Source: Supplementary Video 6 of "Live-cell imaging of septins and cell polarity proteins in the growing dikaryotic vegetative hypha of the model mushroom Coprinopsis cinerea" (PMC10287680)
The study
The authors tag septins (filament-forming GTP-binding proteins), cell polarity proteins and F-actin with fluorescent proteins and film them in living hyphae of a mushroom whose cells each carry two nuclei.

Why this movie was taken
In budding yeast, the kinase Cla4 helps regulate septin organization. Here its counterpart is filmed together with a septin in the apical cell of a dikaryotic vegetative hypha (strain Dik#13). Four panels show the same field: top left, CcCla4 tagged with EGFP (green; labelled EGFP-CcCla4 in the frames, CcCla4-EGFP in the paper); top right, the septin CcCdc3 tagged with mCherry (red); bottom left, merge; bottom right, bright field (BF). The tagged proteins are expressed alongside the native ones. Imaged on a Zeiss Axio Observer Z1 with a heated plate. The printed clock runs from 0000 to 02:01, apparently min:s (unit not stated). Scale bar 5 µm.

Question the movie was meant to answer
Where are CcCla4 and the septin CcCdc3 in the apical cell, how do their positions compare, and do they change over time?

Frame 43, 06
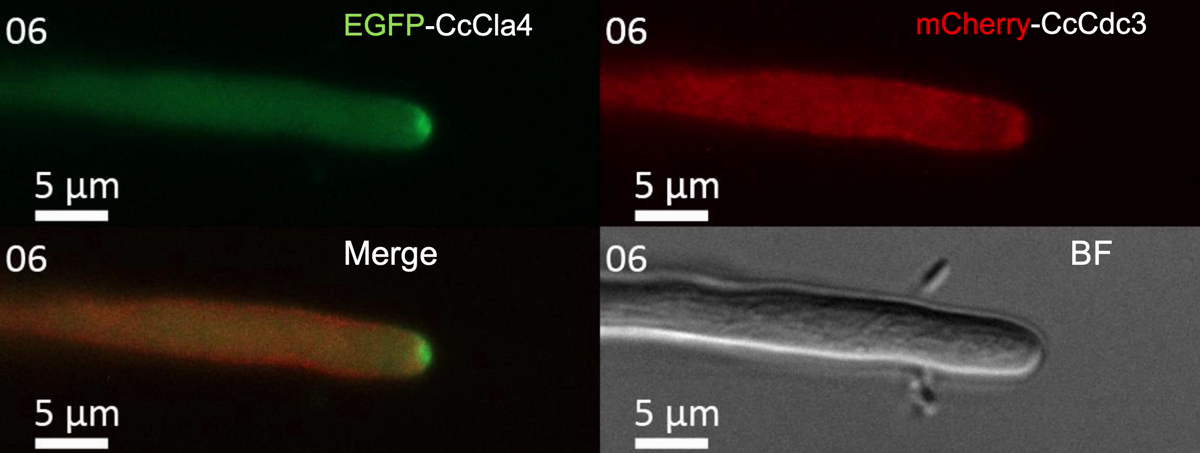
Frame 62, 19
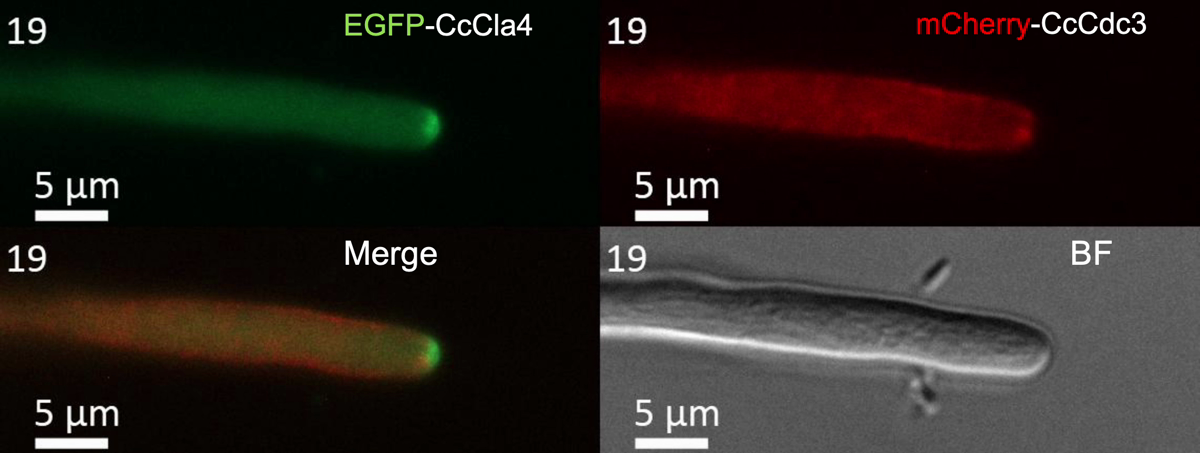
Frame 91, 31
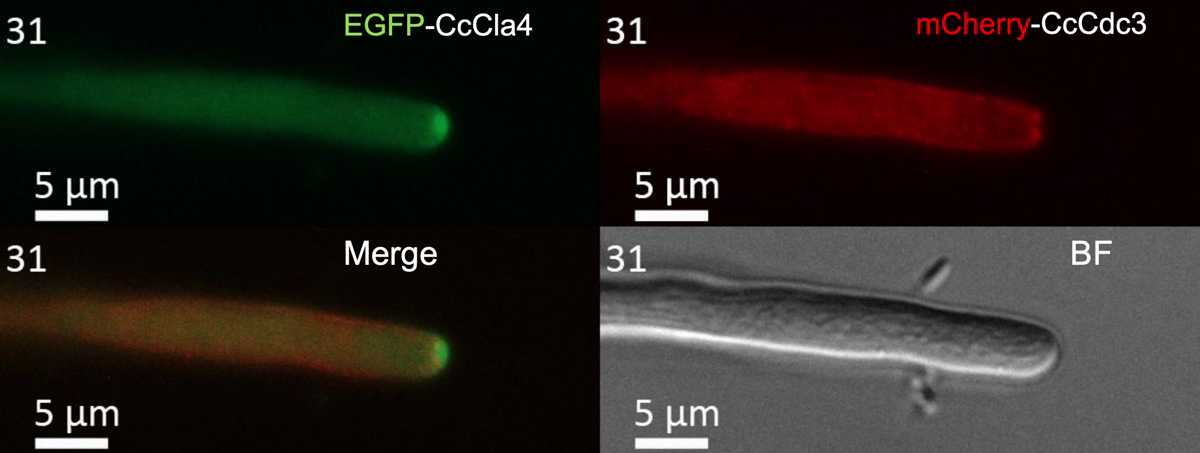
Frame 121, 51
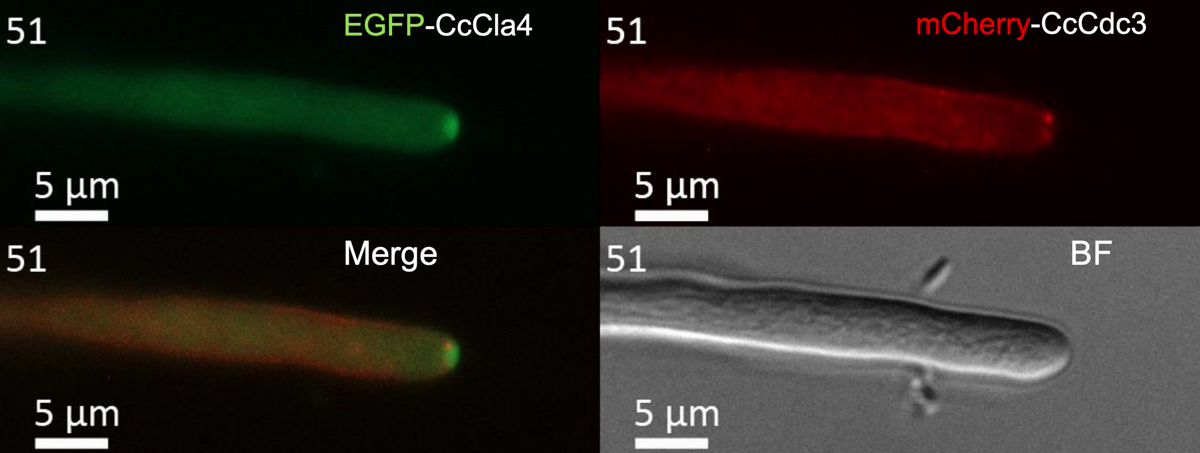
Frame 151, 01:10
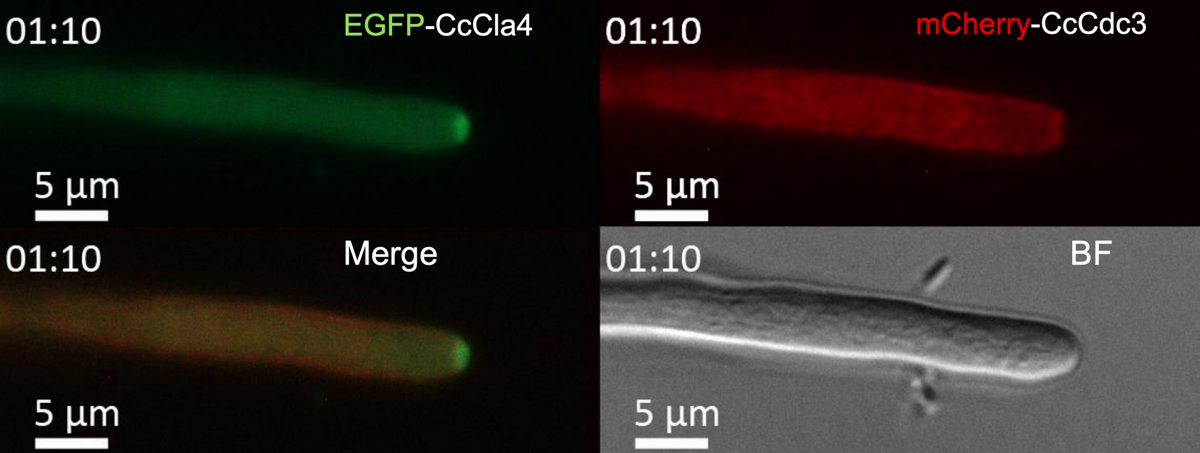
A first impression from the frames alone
A CcCdc3-poor cytoplasmic zone travels with the tip and is not matched by CcCla4. Seen in the frames: CcCdc3 is weaker in the apical cytoplasm than farther back, with a fairly abrupt transition that moves forward as the tip grows, while diffuse CcCla4 shows no comparable step. The contrast looks weaker in some late exposures (01:16 to 01:23 and 02:01), but that is judged by eye. Established: hyphal tips are commonly rich in vesicles and poor in larger organelles. Inference: some mottled internal CcCdc3 may be on organelles or in complexes too large to enter this zone, or seen on cortex above and below the focal plane. Local recruitment to the tip cortex could also drain the pool. The background does not mention such a zone.

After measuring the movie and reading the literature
Septin is dimmer just behind one growing tip
In one filmed mushroom filament, a fluorescent septin is about 30% dimmer in the few micrometres behind the tip than farther back, and this dimmer zone moves forward with the tip while a second tagged protein shows no matching dip; the cause is untested.

What is missing comes first. No free-mCherry control, organelle marker or z-stack exists for this strain among the listed movies, and the one confocal movie that could be measured does not show a 30% septin dip at the same place. The cause is therefore untested, and the finding rests on one hypha.

A hypha grows at its tip, where septins form a ring and a cortical dome. The first reader saw that CcCdc3 also looks weaker just behind the tip, while CcCla4 does not. In the pixels this holds. After averaging repeated frames and straightening the hypha, core CcCdc3 at 2-4 um behind the tip is 63-78% of its level at 8-11 um in 20 of 20 exposures. The pattern moves with the tip: early and late profiles differ by 0.034 when aligned on the tip and 0.146 at fixed positions. CcCla4 core stays at 0.93 or more at 2-5 um in 20 of 20. Hyphal width is constant from 2 um back.

Two words do not survive. 'Abrupt' fails: it is a ramp, hardly steeper than ordinary texture. 'Cytoplasmic' is not shown: the rim dims too, and in widefield, cortex above and below the focal plane adds to apparent cytoplasm.

In spinning-disk Movie 3, two differently tagged septins are brighter at 1-3 um, not dimmer, and dip only 7-10% at 4-8 um, behind a bright cap. The hollow look partly agrees; the size and place do not. A small mCherry-Sumo fusion shows no zone beyond 2 um, in one hypha of another strain on another microscope. Movies 1, 5 and 7 decided nothing.

Growth was about 4.3 um in 2 minutes. I infer that freely diffusing septin would refill such a zone in seconds, so the missing signal more likely belongs to something slow: organelle-bound septin, large assemblies, or out-of-plane cortex. Red blobs in Movie 1, unmatched in green, warn that some mCherry may lie in vacuoles or other organelles.

The text read does not mention the zone, but Fig. 2a shows it plainly. The nearest paper I opened reports ER held out of the Aspergillus apical dome, probably by the endocytic actin collar. Neurospora septin work describes collars and caps. What is left as new is modest: a measured, tip-locked CcCdc3 dim zone in one Coprinopsis hypha.

Verdict: real in this recording, of a familiar kind, visible but unremarked in the paper, cause unknown. A mid-plane septin dip beside flat free mCherry in a confocal z-stack would support exclusion; the same dip in free mCherry would refute it.

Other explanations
Probabilities are for main cause and approximate.
1. Out-of-plane cortex, a tilted hypha or red/green focus difference (about 0.35). For: widefield; mottled texture could be cortex seen face-on; rim also falls; confocal dip is small. Against: the summed cross-section falls to 0.65 and defocus alone should roughly conserve it; the pattern moves with the tip. Not excluded; no z-stack, chromatic focus untested.
2. Cortical septin filling in with membrane age behind the tip (about 0.15). For: rim and core rise together in Movie 6. Against: in Movie 3 the cortex is brighter near the tip.
3. Red signal from subapical vacuoles or other organelles, such as cleaved mCherry or autofluorescence (about 0.15). For: red blobs far back in Movie 1, unmatched by EGFP-CcCdc11b. Against: the weak Movie 3 dip is also in EGFP-CcCdc11a.
4. Tip recruitment draining a diffusing pool (about 0.05). Against: fast refilling, estimated only.
5. Static illumination, bleaching, or Cla4 masking a shared dip (about 0.05). Static shading is rejected by alignment; bleaching should not give a persistent tip-locked shape; masking is limited because late low-Cla4 exposures show at most a 7% green dip.

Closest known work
PMC3691152 (passages opened), nearest: Aspergillus peripheral ER is excluded from the apical dome, with the endocytic actin collar as likely barrier. Same: a tip-linked exclusion zone. Differs: ER marker, ascomycete, no septin.
PMC3653863 (passages opened): Neurospora septins form caps or subapical collars at germ tube tips and are also cytoplasmic. The passages read describe no septin-poor zone behind the collar.
PMC4466420 (not opened, abstract only): Ustilago endosome-linked mRNA transport is needed for septin filamentation; a lead only.
PMC10287680 (source, opened): shows the zone in Fig. 2a, unremarked.
Left as new: only the measurement that the dim septin zone keeps pace with the tip in one Coprinopsis hypha.

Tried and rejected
Fixed shading: rejected by lab-frame versus tip-frame test. In-plane narrowing: rejected, width constant from 2 um. Abrupt edge: not supported by slopes. Replication at the same distance in Movie 3: failed. Movie 1 measurement failed twice, first with negative background-subtracted values, then with sampling cut at the panel edge; numbers discarded. Movie 7 red only viewed, too coarse. Movie 5 only viewed; photoactivation sets its profile. Movie 3 green had about 1% saturated samples. Movies 2, 4, 8 and 10-14 not opened (limit of 5). No free-mCherry control exists among the listed movies. Literature searches returned no title or opening describing this septin zone; that is not proof of absence.

